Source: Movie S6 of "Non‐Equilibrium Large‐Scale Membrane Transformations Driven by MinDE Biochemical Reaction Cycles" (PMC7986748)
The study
A cell-free reconstitution. Purified E. coli MinD and MinE, with ATP, are put on flat lipid vesicles lying on a glass-supported lipid bilayer. MinD binds membrane in its ATP-bound form; MinE triggers ATP hydrolysis and MinD release. The authors ask whether this reaction cycle can do mechanical work on membranes.

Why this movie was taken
It tests a condition with weaker adhesion between vesicle and support, probably 10 mol % of the negatively charged lipid DOPG rather than 30 % (text reference; not printed in the frames). MinE is added after MinD-ATP binding has reached equilibrium; the exact moment of addition relative to the clock is not stated. Left: MinD (cyan, 20 % EGFP-MinD). Middle: membrane (red, Atto655-DOPE). Right: overlay (labelled "Overlape"). Proteins are typically 1 µM each. Fluorescence images; focal height not stated. 31 frames, clock 00:00:00 to 01:15:00, so about 2.5 min apart if evenly spaced. Scale bar 5 µm.

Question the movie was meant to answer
Does the shape of the flat vesicle membrane change over time with MinD and MinE present, and if so, how and where?

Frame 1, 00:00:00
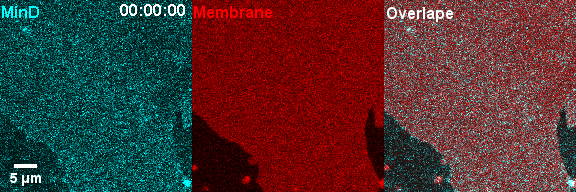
MinD is a peripheral ATPase. With ATP bound it dimerizes, and its amphipathic helices insert into the membrane, favouring anionic lipids. MinE binds this membrane-bound MinD and triggers hydrolysis, so MinD falls off, exchanges its nucleotide in solution and rebinds. In cells and on supported bilayers, this cycle is known to organise MinD into oscillations or travelling waves (PMC8155659). Here the substrate is a flattened vesicle resting on a supported bilayer, probably with little DOPG and so weak adhesion. The experiment asks whether cycling proteins can bend or lift such a membrane, as inserted helices, protein crowding or changes in adhesion might.

At the start the vesicle is flat and quiet. Its Atto655-DOPE signal is even across a broad sheet that ends at sharp edges. In two gaps the dye falls to about a third, which fits one supporting bilayer left bare beside a sheet that stacks two more on top. MinD covers the sheet without bands or patches, apart from a few bright puncta, but it is about 15 % sparser on the upper sheet toward the narrow gap. MinD is about 40 % dimmer in the larger gap, so the signal there probably mixes protein in solution with MinD on the underlying bilayer. This looks like MinD binding near equilibrium, before any strong MinE-driven pattern; whether MinE is already present cannot be told.

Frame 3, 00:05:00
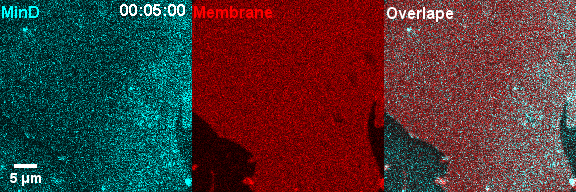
MinD has gathered into a strong large-scale pattern, a sign that MinE is probably now driving hydrolysis and release. At 00:02:30 the main sheet is still about 20 % poorer in MinD toward the top of the narrow gap, while a rounded lobe beyond that gap is clearly enriched. The lobe ends at a sharp arc above the gap's tip where Atto655-DOPE shows no seam, so a second flat vesicle probably abuts the main sheet there. By 00:05:00 the slope on the main sheet has reversed: a broad, diffuse MinD-rich zone beside the narrow gap carries about 50 % more MinD than the sheet farther away. This fits local cooperative rebinding alongside MinE-stimulated detachment elsewhere. Min waves on supported bilayers often cycle within a minute or two, so at this sampling neither direction nor speed can be read.

The sheet stays mostly flat, but a few patches of weaker Atto655-DOPE signal, about 1.5 µm across, appear at 00:05:00, all inside the MinD-rich zone. They may be places where membrane has begun to lift out of focus, or small holes. Overlap with MinD at one time point does not yet show that MinD causes the change.

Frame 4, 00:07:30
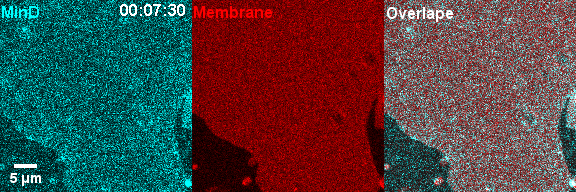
MinD has rebound across the part of the sheet that was depleted at 00:05:00, so the large-scale asymmetry has mostly evened out and MinD again follows the sheet up to the edge of the larger gap. The gain overshoots: beside the larger gap MinD rises by about 80 % in one interval, to roughly a third above its level at 00:00:00. Loss and recovery of MinD at one site within 2.5 minutes fits release, nucleotide exchange and rebinding, probably driven by MinE. A wave passing between samples and a synchronous rise across the sheet would look alike here.

The small patches of weaker Atto655-DOPE signal persist at the same sites with nearly the same size and depth, although MinD is no longer concentrated around them. They are therefore membrane features that outlast one MinD phase, whether lifted areas or small holes, and do not simply mirror the momentary MinD density. Small membrane bodies along the larger gap's edge have been there since the start and do not change. Most of the sheet remains flat, so MinD recovery has not yet brought widespread deformation.

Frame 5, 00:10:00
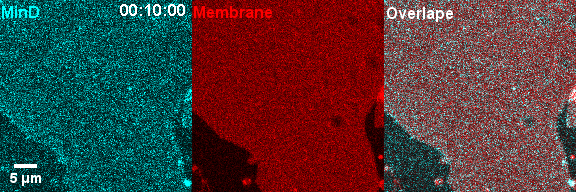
MinD has settled into broad, nearly even coverage of the main sheet, slightly weaker than at 00:07:30. No front or band is visible, so some net release, probably MinE-stimulated, may have followed the earlier rebinding. With samples this far apart, the system could equally be in a uniform phase between waves.

Membrane piles up at the upper end of the narrow gap, where Atto655-DOPE has become locally very bright and MinD is bright at the same spot. More membrane is stacked there, perhaps as the edge of the neighbouring lobe folds or curls upward. MinD on the extra bilayer would then brighten too, so the overlap does not show which came first.

On the main sheet, the weak-signal patch nearest the narrow gap has nearly doubled in area and darkened at the same site, while others nearer the top remain faint. It grows although MinD is now spread evenly around it. Away from the edges and these few sites the sheet is still flat.

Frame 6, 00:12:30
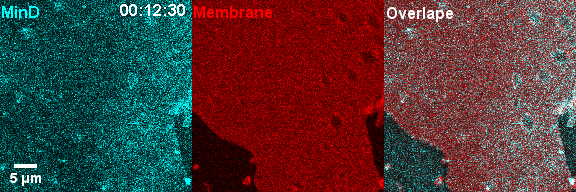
MinD has re-formed the large-scale asymmetry seen at 00:05:00: it is dense on the half of the sheet beside the narrow gap and nearly a third sparser farther away. A pattern that fades and returns on the same side fits repeated release and rebinding, probably driven by MinE, though sampling still hides the wave direction and period. The larger gap's edge disappears in MinD because the sheet has lost protein down to the gap's level; the signal in the gap itself has not changed.

The sheet's interior is now changing too. Several more patches of weak Atto655-DOPE signal, about 1 to 2 µm across, have appeared or sharpened, all in the MinD-rich half. At one very faint patch MinD is about 40 % above the surrounding sheet, perhaps as a partial ring. A plain hole should lose bilayer and MinD together, so this fits membrane that is curving or lifting while MinD still reaches it, but one patch at one time is weak evidence.

MinD and membrane are both very bright at the upper end of the narrow gap, which has shortened by about a micrometre as membrane now occupies its tip.

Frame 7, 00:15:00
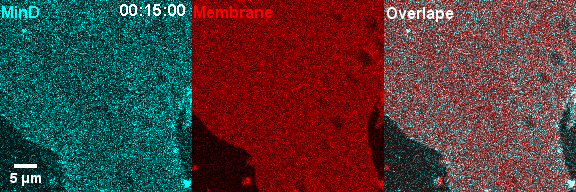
MinD has rebound to the depleted half of the sheet, again within one 2.5-minute interval, so the asymmetry of 00:12:30 has given way to nearly even coverage as it did at 00:07:30. MinD in the larger gap falls by about a third meanwhile, while the sheet beside it gains about half, so the edge that was hidden is now sharp. The bilayer under the gap may therefore release MinD while the sheet gains it, probably through the MinE-driven cycle, although rebinding that drains the local solution could also contribute.

The weak Atto655-DOPE patches persist at roughly the same sites and nearly double in total area, the largest now over 2 µm across. The three best-defined ones carry about a quarter less MinD than the sheet around them, and no patch is now enriched, so the gathering at 00:12:30 was transient. Some patches thus resemble the gap, which keeps holes possible; membrane lifted out of focus would also dim both signals. MinD's return has not flattened these patches, and the rest of the sheet's interior remains flat.

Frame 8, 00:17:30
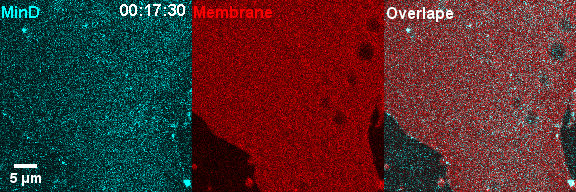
MinD has again come off the half of the sheet beside the larger gap, by nearly 40 %, while the narrow-gap side loses only about a fifth, the third return of this asymmetry after 00:05:00 and 00:12:30. The uneven spacing of these returns probably reflects sparse sampling of a faster MinE-driven cycle. The larger gap's edge nearly disappears from the MinD channel, although Atto655-DOPE still marks it sharply. The sheet's loss causes most of this: the gap's own rise is small and close to the noise, so it says little about whether the underlying bilayer takes up the released MinD.

The weak Atto655-DOPE patches have become rounder and better defined, and the largest, near the top, has almost doubled in area to about 3 µm across and darkened, just as MinD thins. The patches are now only some 10 to 20 % poorer in MinD than the sheet, a step like that at the gap. This fits round holes shaped by line tension, or membrane domes lifting out of focus with MinD on the bilayer below; one focal plane cannot separate them.

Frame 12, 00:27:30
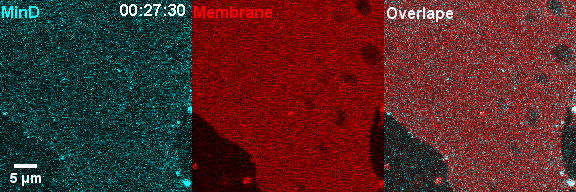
MinD's large-scale asymmetry fades after 00:17:30. By 00:20:00 MinD covers the sheet almost evenly, and by 00:25:00 to 00:27:30 it is weaker overall with only a modest step at the larger gap. The cycle may be moving toward more MinD in solution or a faster, blurred pattern, though bleaching would also dim EGFP-MinD.

Deformation keeps growing while MinD is even and sparse. The largest weak Atto655-DOPE patch widens by about 40 % in area, and the patches together cover roughly 30 µm², up from 18 at 00:17:30. Not all sites are fixed: two patches, near the top and in the middle, shift by roughly 3 to 4 µm while the gap edge stays in place. They are probably not pinned defects; pockets lifted off the support could move this way, as could holes in a fluid sheet. Most stay paler than the true gaps, slightly favouring lifting. The largest alternates between round and slightly elongated, so its border is soft and gives no clear sign of a stable line tension.

At the upper end of the narrow gap, membrane piles up brightly with MinD at 00:20:00 to 00:22:30, then partly disperses.

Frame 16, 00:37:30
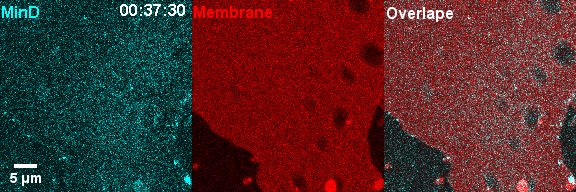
MinD is still being redistributed, so the fading at 00:27:30 was not a lasting drift toward solution: by 00:30:00 MinD is again about a third denser on the narrow-gap side than on the far upper sheet, and sparse toward the larger gap. This asymmetry is present in every sample to 00:37:30, instead of alternating with even coverage. The pattern may have slowed, or sampling may be catching similar phases of a faster cycle.

The weak Atto655-DOPE patches change most. Several near the narrow gap darken and widen, the largest reaches about 4 µm across, and together they cover about 47 µm², half again as much as at 00:27:30. A first faint patch also appears in the far half at 00:35:00. The darkest now approach the gap's dye level, so paleness no longer favours lifting over holes. At 00:30:00 the sheet briefly pushes some 2 µm into the larger gap, then withdraws.

A rounded membrane body about 3 µm across, bright in both MinD and dye, first shows at the lower margin of the view and then moves in, so it probably drifted in. By 00:37:30 its MinD has roughly halved while its dye stays bright. MinD probably detaches from membrane that remains, though the body is again at the margin then.

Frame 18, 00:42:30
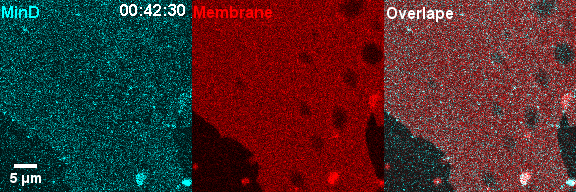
MinD is still cycling, and its asymmetry now turns, so the persistence to 00:37:30 was not a lasting slowdown. By 00:40:00 the whole lower sheet, including the side beside the narrow gap, carries some 10 to 20 % less MinD than the upper sheet. By 00:42:30 coverage is almost even, with both gaps dim. A travelling wave could do this, but sampling hides its path.

The rounded body stays dye-bright with reduced MinD, still well above the sheet, and regains much of it by 00:42:30. This supports release and rebinding on lasting membrane, although at 00:40:00 the body is partly out of view.

At 00:40:00 MinD gathers at one small Atto655-DOPE-poor patch, about 50 % above the sheet around it and well above the larger gap. An open hole would not hold more MinD than either, so this modestly favours a lifted pocket with its own MinD exchange. By 00:42:30 this excess is gone. Other faint patches have appeared in the upper middle and the far half, so deformation is no longer confined to the narrow-gap side. Membrane again piles up with MinD at the narrow gap's upper end, blunting its tip.

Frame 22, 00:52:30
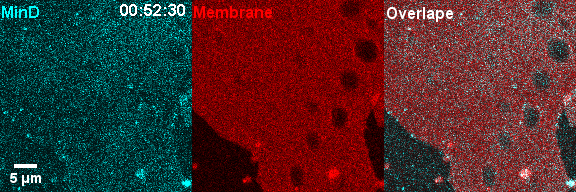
MinD holds nearly even coverage of the sheet to 00:47:30, then leaves its lower part by 00:50:00. By 00:52:30 it is sparse over the lower sheet on the larger-gap side and denser toward the upper narrow-gap side, and the larger gap's edge becomes hard to see in MinD as it did at 00:17:30. MinE-driven release and rebinding therefore probably still run after 50 minutes. The rounded body loses about half its MinD at 00:50:00 and partly regains it by 00:52:30 while staying dye-bright and in view, a clearer case of exchange on lasting membrane.

The weak Atto655-DOPE patches change more lastingly. Many pale at 00:45:00, and the small ones farther into the sheet disappear; those nearer the narrow gap then darken and broaden, one of them doubling in area to over 3.5 µm across. Paling and recovery near the same sites suits pockets that settle and lift again better than holes, though a focus shift could mimic it. Their growth while MinD coverage alternates suggests deformation accumulates over many cycles.

The membrane pile at the narrow gap's upper end disperses by 00:45:00, restoring its pointed tip, and partly returns by 00:52:30.

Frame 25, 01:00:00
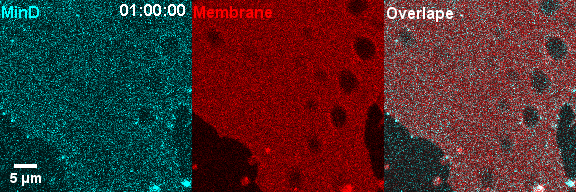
MinD rebinds the lower sheet, so the larger gap's edge returns faintly to the MinD channel at 00:55:00 and clearly by 01:00:00, while signal inside the gap stays about constant. Cycling probably continues at one hour. The rounded body, still dye-bright, gains strong MinD at 00:55:00, then loses about half by 00:57:30 while drifting down, partly out of view.

The weak Atto655-DOPE patches fluctuate individually: the lowest two change in area and depth and are smallest and darkest at 00:57:30, then pale again, while the largest stays dark. At 00:57:30 MinD gathers at one contracted patch, about 30 % above the sheet, as at 00:40:00, again suggesting a pocket with its own MinD exchange. The larger dark patches do the opposite: they are poor in MinD at 00:57:30, and by 01:00:00 one near the narrow gap holds only about half the sheet's level. MinD and lifting are not locked together. In the far half, where only faint patches came and went before, one about 3 µm across appears within a single interval at 01:00:00.

The free margins also reshape: the larger gap's straight edge recedes into rounded lobes, and the narrow gap opens and its tip blunts, probably under line tension.

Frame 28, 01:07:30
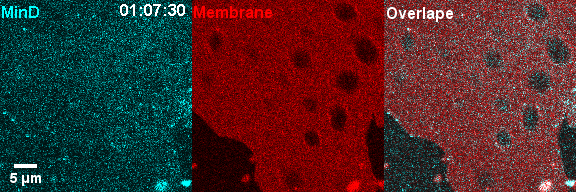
MinD goes through another release phase, so the MinE-driven cycle is probably still running after 67 minutes. At 01:02:30 MinD covers the sheet and the larger gap's edge is sharp. From 01:05:00 that edge fades, as the sheet loses about a fifth and the gap gains a similar fraction. By 01:07:30 the lower sheet beside the larger gap is sparse in MinD while the narrow-gap side stays denser. The rounded body stays dye-bright and carries strong MinD again by 01:07:30.

The sheet keeps deforming farther from its margins. At 01:02:30 several faint Atto655-DOPE-poor patches appear in its upper middle. By 01:05:00 an elongated patch of about 8 µm² spans two of them, and by 01:07:30 it is rounder and darker at about the same area. They probably coalesced and relaxed under membrane tension, which pockets or holes in a fluid sheet could both do. A lower patch pales and elongates, then rounds and darkens, while the lowest darkens and then pales. Such reversibility still favours lifted pockets. The larger gap's lobed edge smooths, and membrane fills the narrow gap's upper end.

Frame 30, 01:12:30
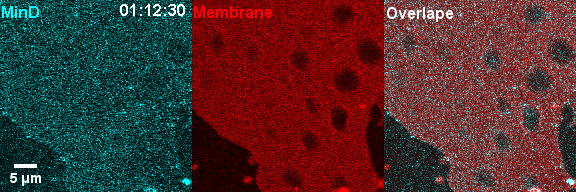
MinD rebinds across the sheet by 01:10:00 and stays nearly even to 01:12:30. The larger gap becomes slightly MinD-poorer and its edge returns, so the MinE-driven cycle probably continues past 72 minutes. The darker Atto655-DOPE patches do not follow the gap. Most carry about a quarter less MinD than the sheet around them, and the largest were similarly depleted during the release phase at 01:07:30, when the step at the gap had almost gone. MinD at these patches is therefore not simply the bare supporting bilayer seen through a hole; a pocket with its own membrane, partly out of focus, fits a little better.

The patches remain dynamic. One in the far half sharpens at 01:10:00 and almost vanishes by 01:12:30, and two near the narrow gap pale and then partly return, while a larger one above them broadens. Such rapid reversal still favours local lifting and settling, though focus could contribute.

The larger gap's edge retreats by up to about 2 µm into two lobes at 01:10:00, then advances into a nearly straight margin while MinD stays high. Line tension alone does not easily explain these alternations; changing adhesion or membrane tension probably contributes. The rounded body drifts mostly out of view by 01:12:30, so its MinD can no longer be followed.

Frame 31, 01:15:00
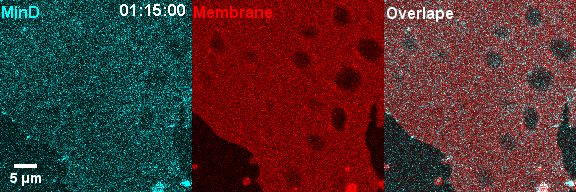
MinD appears to be entering another release phase: it thins by about a tenth over the lower sheet beside the larger gap while the upper and narrow-gap sides gain slightly, softening the edge that was sharp at 01:12:30. Signal inside both gaps changes no more than the noise, so this step is set by the sheet. MinE-driven cycling therefore probably lasts to the end of the movie.

The sheet deforms and recovers locally in the same interval. A new Atto655-DOPE-poor patch over 2 µm across emerges in its upper middle, whereas a small one near the narrow gap almost vanishes and the lower ones pale. The larger patches persist and hold about 30 % less MinD than the sheet. Opposite changes within one frame argue against a simple focus shift and suit pockets lifting and settling, though holes opening and resealing remain possible.

Over 75 minutes, a nearly featureless sheet has gained about a dozen dynamic patches, the largest about 4 to 5 µm across and together some 7 % of its area, while most of it stays flat. MinD's cycling accompanies this, but without a matched protein-free control the movie cannot show that it supplies the force.

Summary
MinD-ATP binds the membrane through inserted helices. MinE triggers hydrolysis and release, and MinD then recharges with ATP and rebinds. At 00:00:00 MinD covers a flat sheet almost evenly. From 00:05:00 it repeatedly thins over the larger-gap side and returns, often within one 2.5-minute interval, and a new release phase is starting at 01:15:00. This fits MinE-driven cycling, but sampling is too sparse to give wave direction or period: in a companion movie of MinDE on flat vesicles, filmed every 2 s, MinD cycles in about 50 s, so each interval here could hide about three cycles.

The membrane changes more slowly and mostly in one direction. Faint patches poor in Atto655-DOPE appear at 00:05:00, first on the narrow-gap side. Faint ones reach the far half from 00:35:00, a distinct one appears there by 01:00:00, and two probably merge around 01:05:00. Individual patches shift, pale, vanish or return, yet total patch area climbs from about 3 µm² at 00:05:00 to 18 at 00:17:30, 47 at 00:37:30 and roughly 90 at the end, about 7 % of the sheet. The patches are probably buds, membrane lifted from a weakly adhering support, although holes are not excluded. Free edges also retreat and advance by about 2 µm.

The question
The membrane does change shape over time. Patches form inside the sheet, enlarge and multiply: two of about 1.5 µm across at 00:05:00 become about a dozen, the largest 4 to 5 µm across, by 01:15:00. The authors' caption describes these as buds that form and enlarge after MinE is added. One focal plane cannot show height, so lifting is inferred here; in its favour, patches pale and recover, small ones sometimes hold more MinD than sheet or gap, and membrane dye is slightly brighter along their borders, as membrane turning upward would be, though a folded hole edge could do this too.

MinD's cycling accompanies growth but is not locked to it: patches enlarge during dense, sparse and even phases. In liposomes making their own Min proteins, MinD binding alone did not change shape, whereas MinDE oscillations did (PMC6823393), which makes a role for the full cycle plausible. This movie has no matched control: the paper's protein-free movie lasts only 7 minutes and shows spreading vesicles. Photodamage, osmotic drift or spontaneous unbinding could contribute.

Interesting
1. MinD in the larger gap changes little after 00:17:30 while the neighbouring sheet swings by up to half, and over that period the two are uncorrelated. The gap's edge vanishes mainly because the sheet empties. Opposite changes are clearest at 00:15:00 and 01:05:00, so exchange between stacked membranes through solution is possible but unproven. Confidence in exchange is low. Second-scale TIRF with a soluble tracer would test it.

2. Patches recover or change in opposite directions within one interval (00:45:00 to 00:52:30, 01:12:30 to 01:15:00). This suggests pockets exchanging area and trapped fluid through the sheet. Confidence is moderate for reversibility and low for exchange. Z-stacks or interference-based height imaging, with a dye in the gap fluid, would separate pockets from holes and track volume.

3. MinD gathers briefly at individual small patches, 30 to 50 % above the sheet (00:12:30, 00:40:00, 00:57:30), while the large dark ones usually hold 20 to 35 % less. Small pockets may keep curved, MinD-binding membrane in focus until they grow taller, or may run a local cycle out of phase with the sheet. Confidence is moderate for the observation and low for the cause. Fast two-colour imaging of MinD and MinE with height maps would distinguish these.

